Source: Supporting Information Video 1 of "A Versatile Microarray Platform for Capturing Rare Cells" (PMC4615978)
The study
The authors build a microarray for rare cells such as circulating tumour cells. Target cells are pre-labelled in suspension with biotinylated antibodies (e.g. anti-EpCAM), then brought onto a glass surface coated with bovine serum albumin and printed with a regular pattern of streptavidin dots. The area between dots is albumin, meant to limit unspecific binding.

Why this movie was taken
It is a live-imaging test of biotin-labelled cells on the dot pattern. The cells are probably the human breast cancer line MCF-7 with biotinylated anti-EpCAM, but the text does not state this for the movie. It is cited with the early tests on cover slips without microfluidics; whether there is flow here is not stated. Single panel: apparently transmitted light overlaid with red fluorescence. Red dots are streptavidin/Cy3; other colours are not explained. The printed clock runs from 11:27:08 to 11:55:40, about 28.5 min over 64 frames (about 27 s per frame on average). No scale bar; dot spacing is not given.

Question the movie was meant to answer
How do labelled cells behave when they arrive at the surface, on the dots and between them, over time?

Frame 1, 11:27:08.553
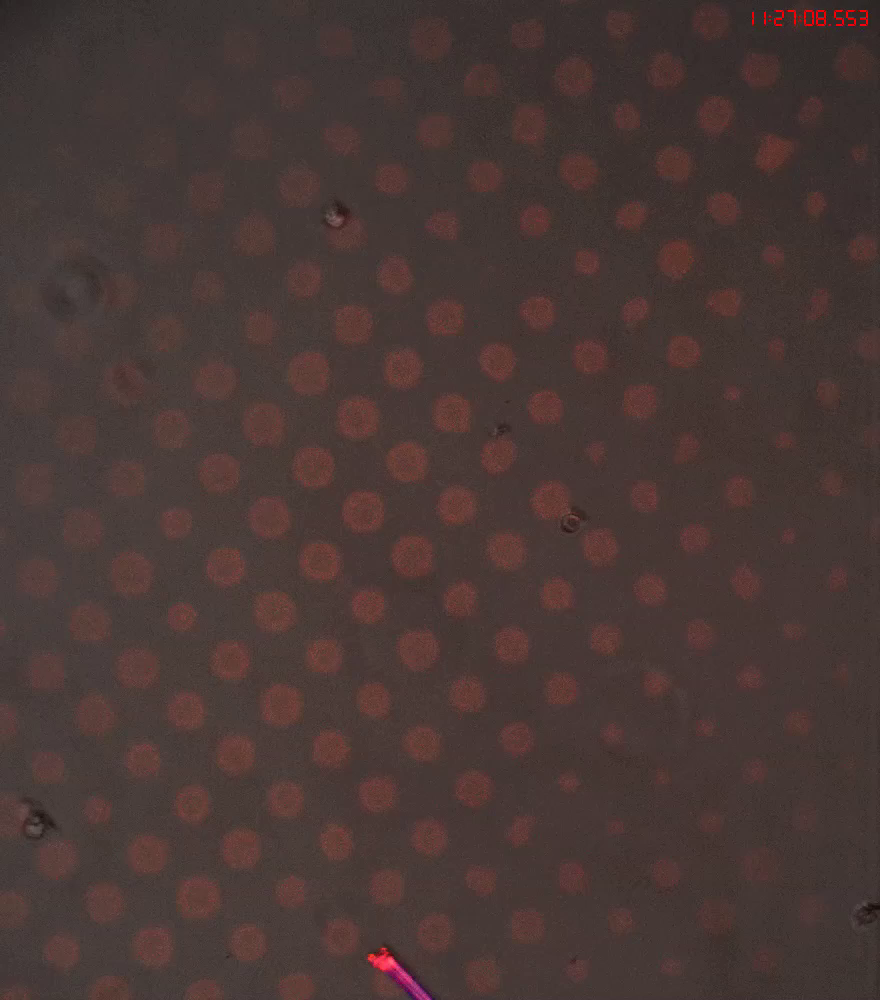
The system is an adhesive surface made to catch cells by a molecular tag rather than by their own adhesion. The cells, probably MCF-7, should carry biotinylated antibody on EpCAM, a membrane glycoprotein of epithelial cells. Each streptavidin dot offers many biotin-binding pockets. A cell that settles onto one should form a few biotin–streptavidin links, then more as its flexible membrane flattens against the dot, until the combined bonds hold it almost irreversibly. The albumin between dots offers no such partner, so a cell landing there should stay loose and free to drift until it meets a dot. The experiment tests whether that difference really sorts the cells.

At this moment the surface is nearly unoccupied. The Cy3-labelled streptavidin forms a regular array, but its dots are uneven, with many small or ragged ones along one side, so capture area probably varies. Only a few refractile bodies lie near the surface, some perhaps cells and others debris; the ring-shaped one in the close-up touches the rim of a dot. A blurred ring elsewhere is probably a cell still suspended above the focal plane. One frame cannot show which of these are bound. Nearly every dot is still vacant, so later arrivals can be followed from the start.

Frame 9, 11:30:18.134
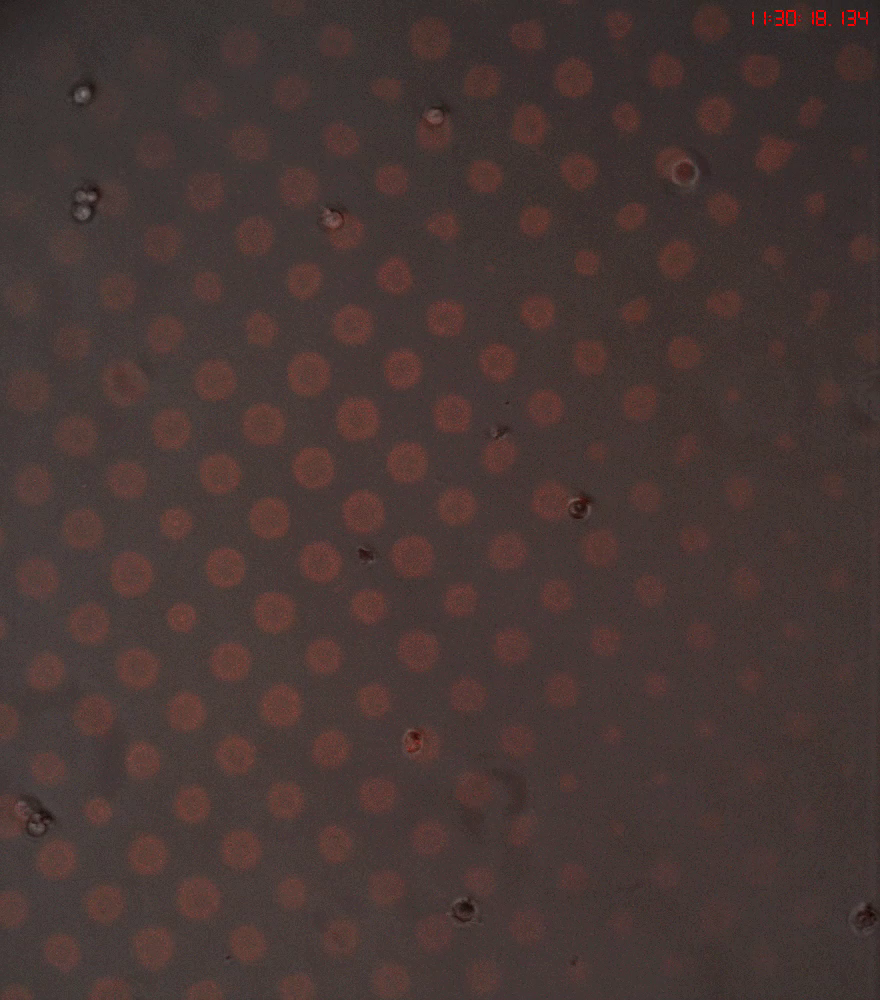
Cells are now arriving from suspension, and those that have come into focus touching a streptavidin dot stay there. Blurred bodies pass above the focal plane and a few come into focus at the surface, as expected for cells sinking through the medium. One landed on a dot's edge about a minute and a half in and, after a small shift, has held that place since; it may be the out-of-focus body seen about one dot spacing away 24 seconds earlier. Another has reached a dot rim in the upper half. A third lies over a dot nearby but is still slightly out of focus, so it is probably suspended and not yet in contact.

The ring-shaped body noted earlier slid slightly around its dot's rim without leaving, and a newly landed doublet turned in place. Both fit a small, flexible first attachment, probably a few biotin–streptavidin links, though the chemistry is not visible.

Selectivity is incomplete so far: one cell and a smaller particle sit between dots. These may be resting loosely, or stuck nonspecifically to the albumin.

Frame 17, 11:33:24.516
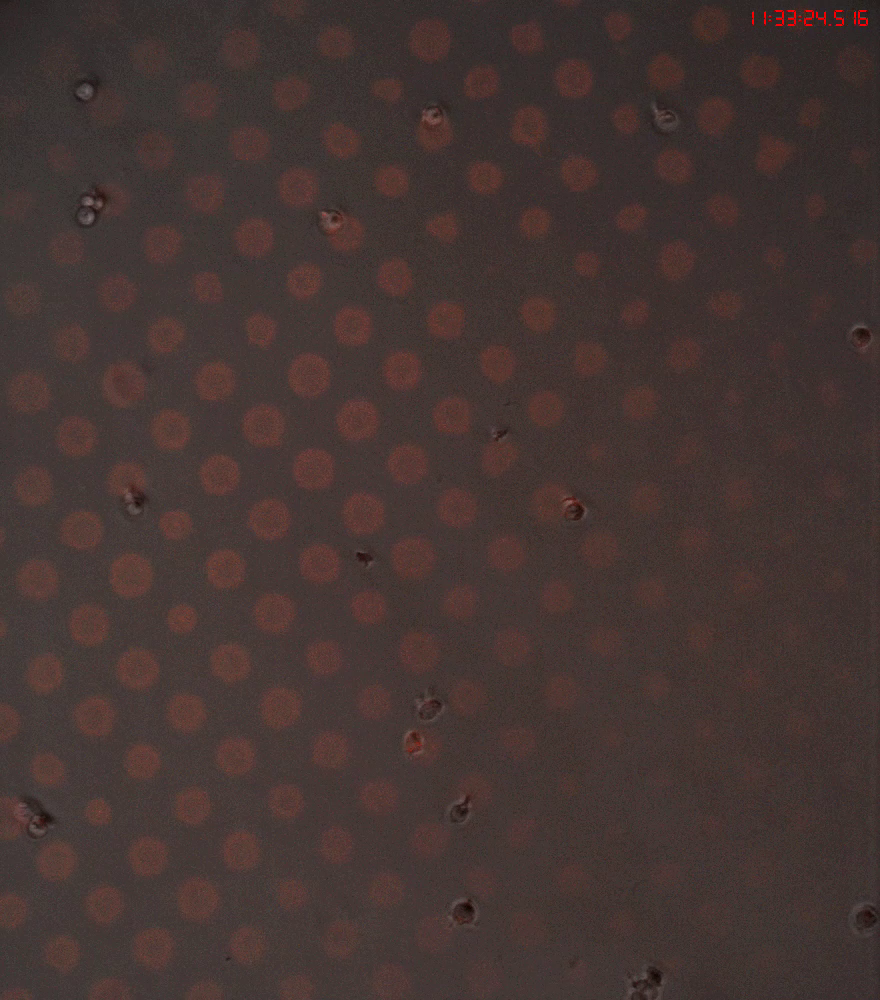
Cells reach the dots in two steps: they settle out of slowly drifting liquid, then shift along the surface until something holds them. At least four sank into focus in these three minutes, and all moved in roughly the same direction while landing. This suggests gentle flow or convection carries them, rather than attraction to streptavidin.

Two of the arrivals show capture. One settled on albumin beside a dot and slid onto its rim over about a minute; another moved a shorter way, its projection now reaching a dot's edge. Biotin–streptavidin links probably stop such cells at first contact, which would explain why they sit on rims.

The cell that hung blurred over an upper dot was carried past it, coming down within 24 seconds between dots, where it still creeps slightly. Another has stayed between dots for about two minutes, so albumin does not quickly release every cell. Several landed cells bear small projections, perhaps blebs or attached debris. None has visibly spread.

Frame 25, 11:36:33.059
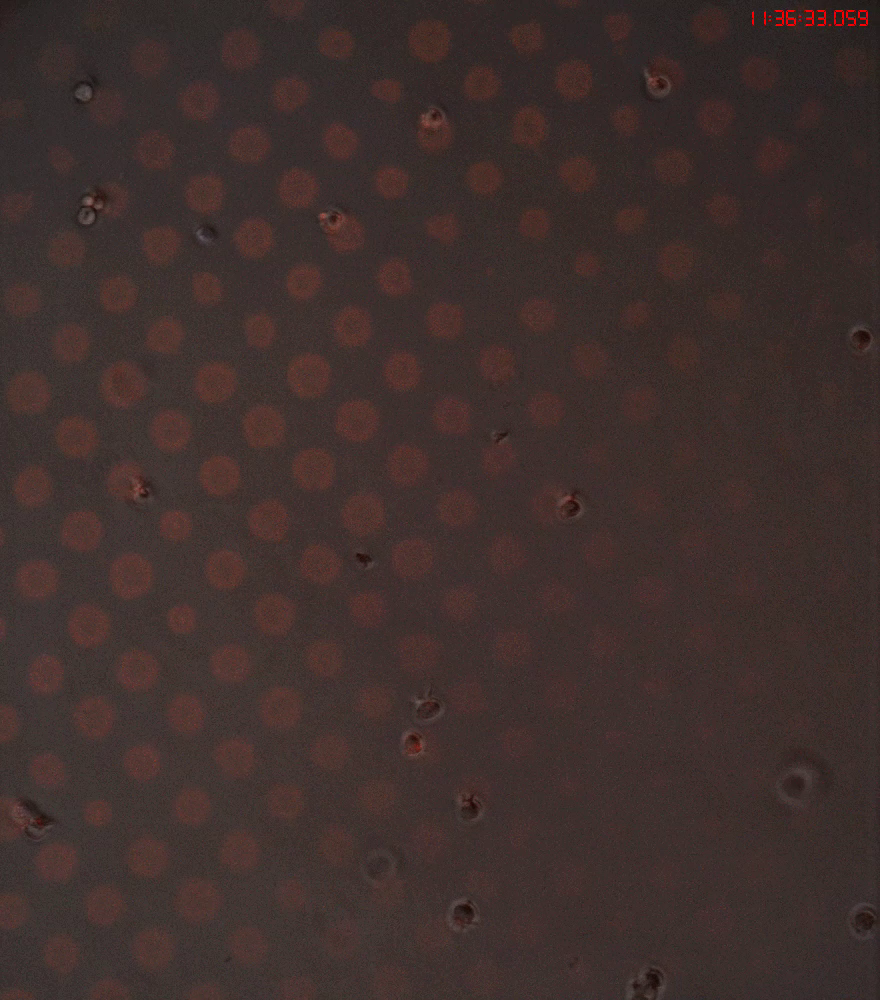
The surface drift that first left one cell on albumin has now carried it to a capture site. The cell creeping between upper dots moved a little over half a dot spacing in some two minutes. Its small projection pointed ahead and touched the next dot first; the body followed onto the near rim, stopped abruptly and has stayed there for the last minute. This supports weak hold on albumin and arrest at contact with streptavidin, probably through biotin bonds.

Suspended cells do not respond to dots below them. One blurred body, probably a cell, drifted over at least two dots, slowed as it came into focus, and stopped on albumin between dots. Slower flow near the glass probably explains the braking, and it has since stayed put for about half a minute.

No cell already on a dot has left. The one whose projection touched a dot's edge swung slightly further onto it. The ring-shaped cell, whose centre first lay outside its dot's rim, has edged inward until the centre lies just inside. Both are consistent with a growing contact. Two more blurred bodies are still suspended above.

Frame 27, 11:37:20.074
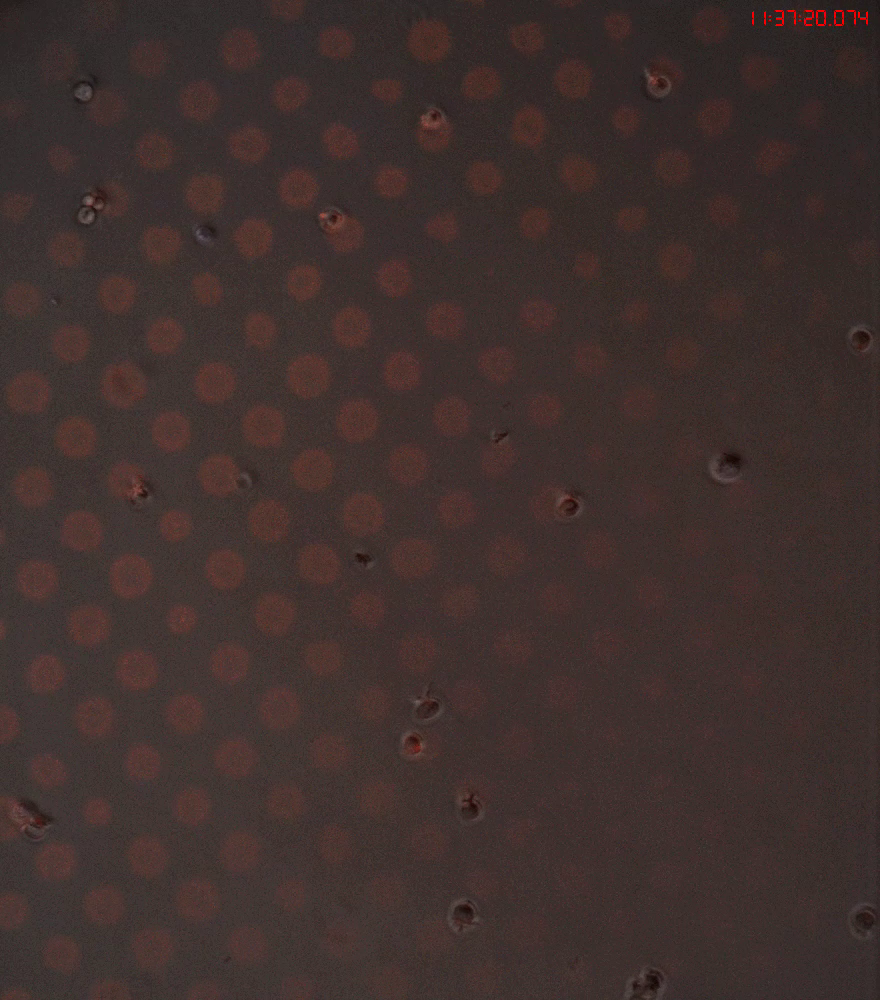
The liquid is still delivering cells from above. The two suspended bodies, probably cells, travelled on nearly parallel paths across roughly five or six dot spacings in 47 seconds, while the attached cells held their places. Shared direction at well-separated sites again points to flow or convection, not to cells steering toward streptavidin.

Both slowed as they sharpened. One covered only about half as much ground in the second 24 seconds as in the first, while the other slowed less and is still blurred. Sinking into the slower liquid near the glass would explain this, and such braking should give a membrane more time to form its first biotin–streptavidin bonds. The blurred cell now overlaps the upstream rim of a dot, and the sharper one lies close to a dot too faint to judge contact. Neither has yet been shown to stop.

The cells resting on albumin have hardly moved either, so staying still does not by itself prove specific capture.

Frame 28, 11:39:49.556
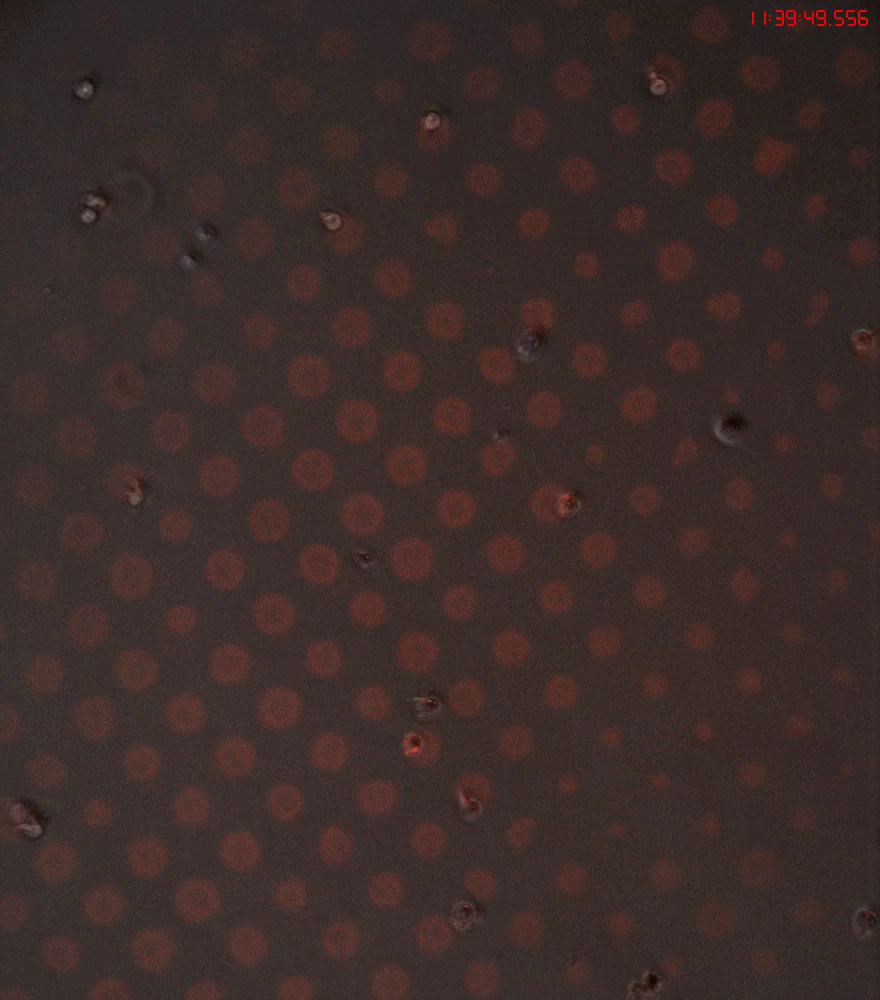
The first-attached cells keep their hold, while newcomers still move. In the two and a half minutes since the last note, no cell seated on a streptavidin rim has left, as expected if many biotin bonds share the load. The blurred body that overlapped a dot is gone from that site, so it was probably passing above without binding. Its sharper companion, if the same cell, has moved little more than half a dot spacing and is on albumin beside a small dot.

A new cell lies against a dot's lower rim in the upper half, though one frame cannot show whether it has stopped. Another small body lies between dots near an earlier off-dot cell, and a blurred ring suggests one more in suspension.

A focus shift now reveals dots on the formerly faint side. One lower cell proves to sit on a rim, but the cell with projections just above the brightest one lies between dots. Part of the brighter signal inside cells comes from this shift. The brightest rim cell, however, was already brighter than the dots around it minutes earlier, so focus is not its whole cause; streptavidin transfer, autofluorescence and light gathered by the round cell remain possible.

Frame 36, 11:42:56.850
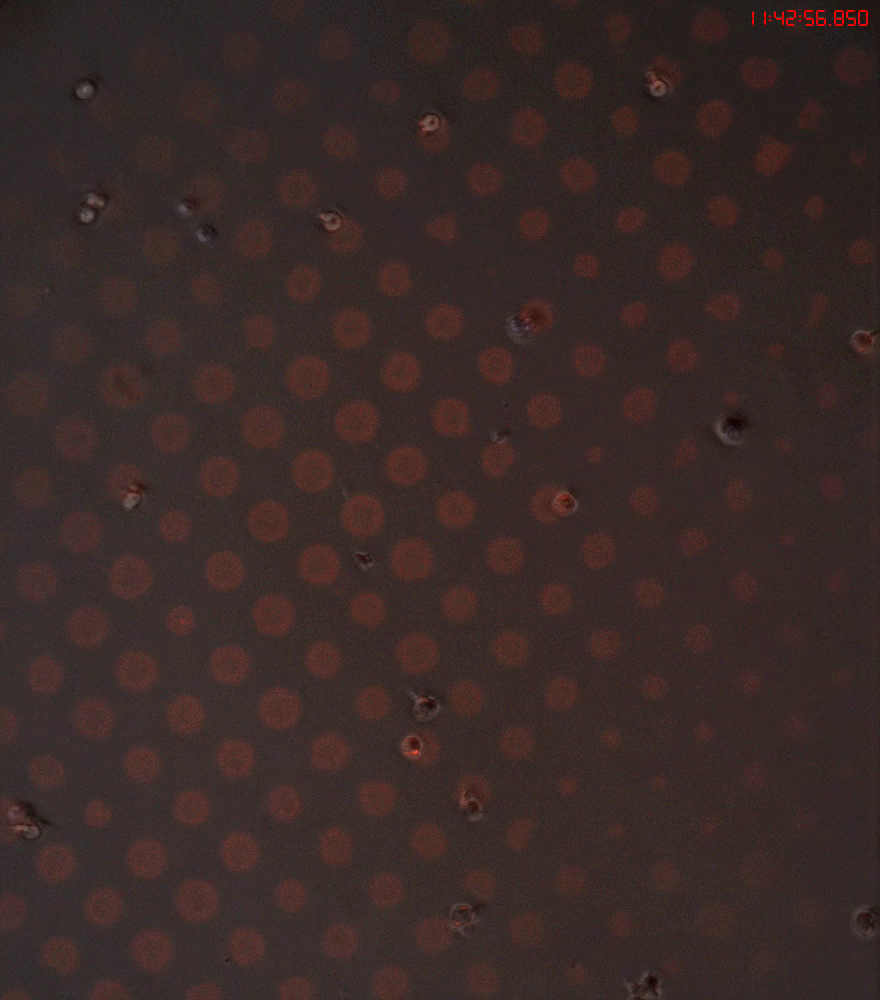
Capture is now limited by small repositioning, because I see no new cell sinking to the surface. The cell lying below an upper dot rolled partway round its rim within the first 24 seconds, overlapped it more, and has held there since. Sliding to a new contact point and then stopping suggests a few early bonds that could break and re-form, probably followed by more biotin–streptavidin links.

Of the two bodies between dots, one stayed put on albumin while the smaller crept past it. Its path was nearly straight, about four-fifths of a dot spacing in some two minutes, in the direction in which other cells drift. It came closest to its neighbour midway and then drew away, which fits independent creeping better than a tether that would swing it at constant distance. It stopped on reaching the rim of a faint dot and has stayed for about a minute, again as if streptavidin ended the slide. The cell it passed shows that albumin can also hold a cell.

The blurred ring drifted away without landing. The other attached cells kept their places, without clear spreading.

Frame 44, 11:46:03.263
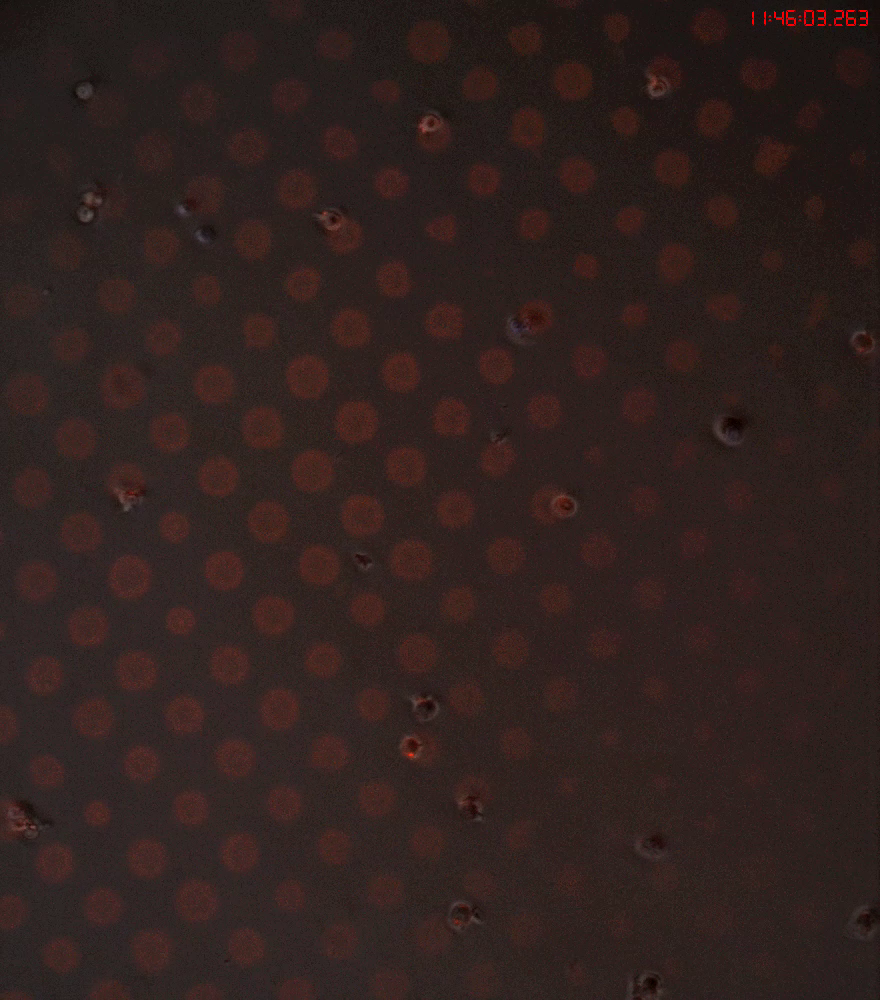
Delivery from suspension has resumed, but at a trickle: only one newcomer, probably a cell, reached the surface in these three minutes. It appeared in the lower part of the array about a minute and a half in, covered roughly one dot spacing in the next 24 seconds, then slowed sharply and has barely moved since. This repeats the braking seen before, as expected for a sinking body entering slower liquid. It passed over the edge of a faint dot, yet it stopped just beyond, apparently on albumin. Probably it was still too high to touch, or that dot offers little streptavidin; focus there is too poor to exclude rim contact.

The seated cells stayed at their dots. One cluster on a left-hand dot changed its outline without leaving, probably by pivoting on a small attachment. The ring-shaped cell continues to settle inward, its centre now well inside the rim, while cells parked on albumin have not shifted. A contact that grows where streptavidin is available would explain the difference. The small body that stopped at the faint dot has stayed still, which fits its having found a hold. Still no cell is clearly spreading.

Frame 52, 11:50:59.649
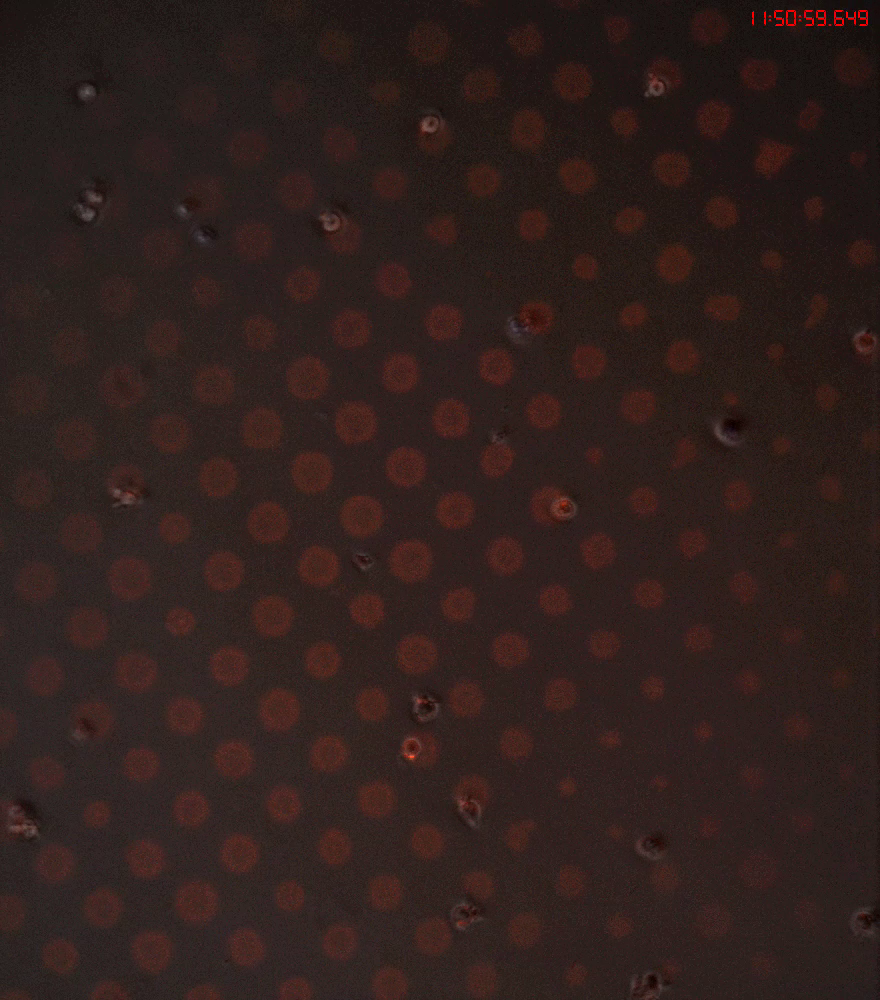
The surface is still receiving cells, but rarely, and the cells already held barely move. Just before the end, one blurred body, probably a cell, crossed a dot in the lower left part of the array. A similar body 23 seconds later overlaps the rim of another dot about two dot spacings away. If it is the same cell, it passed over streptavidin without stopping, probably because it was still too high for its membrane to form biotin bonds. Its present contact is not yet proven to be capture.

The sharper focus on the faint side gives a better view of the slow newcomer there. Its body lies on albumin among small dots, though one edge comes close to the dot it passed, so slight contact cannot be excluded. It has held that place for five minutes, so nonspecific sticking, or simply no force strong enough to move it, is as plausible as capture.

No seated cell has left its dot. One rim cell now looks drawn out to a point, perhaps by pivoting or deforming, but the outline changed along with focus, so I would not call it spreading.

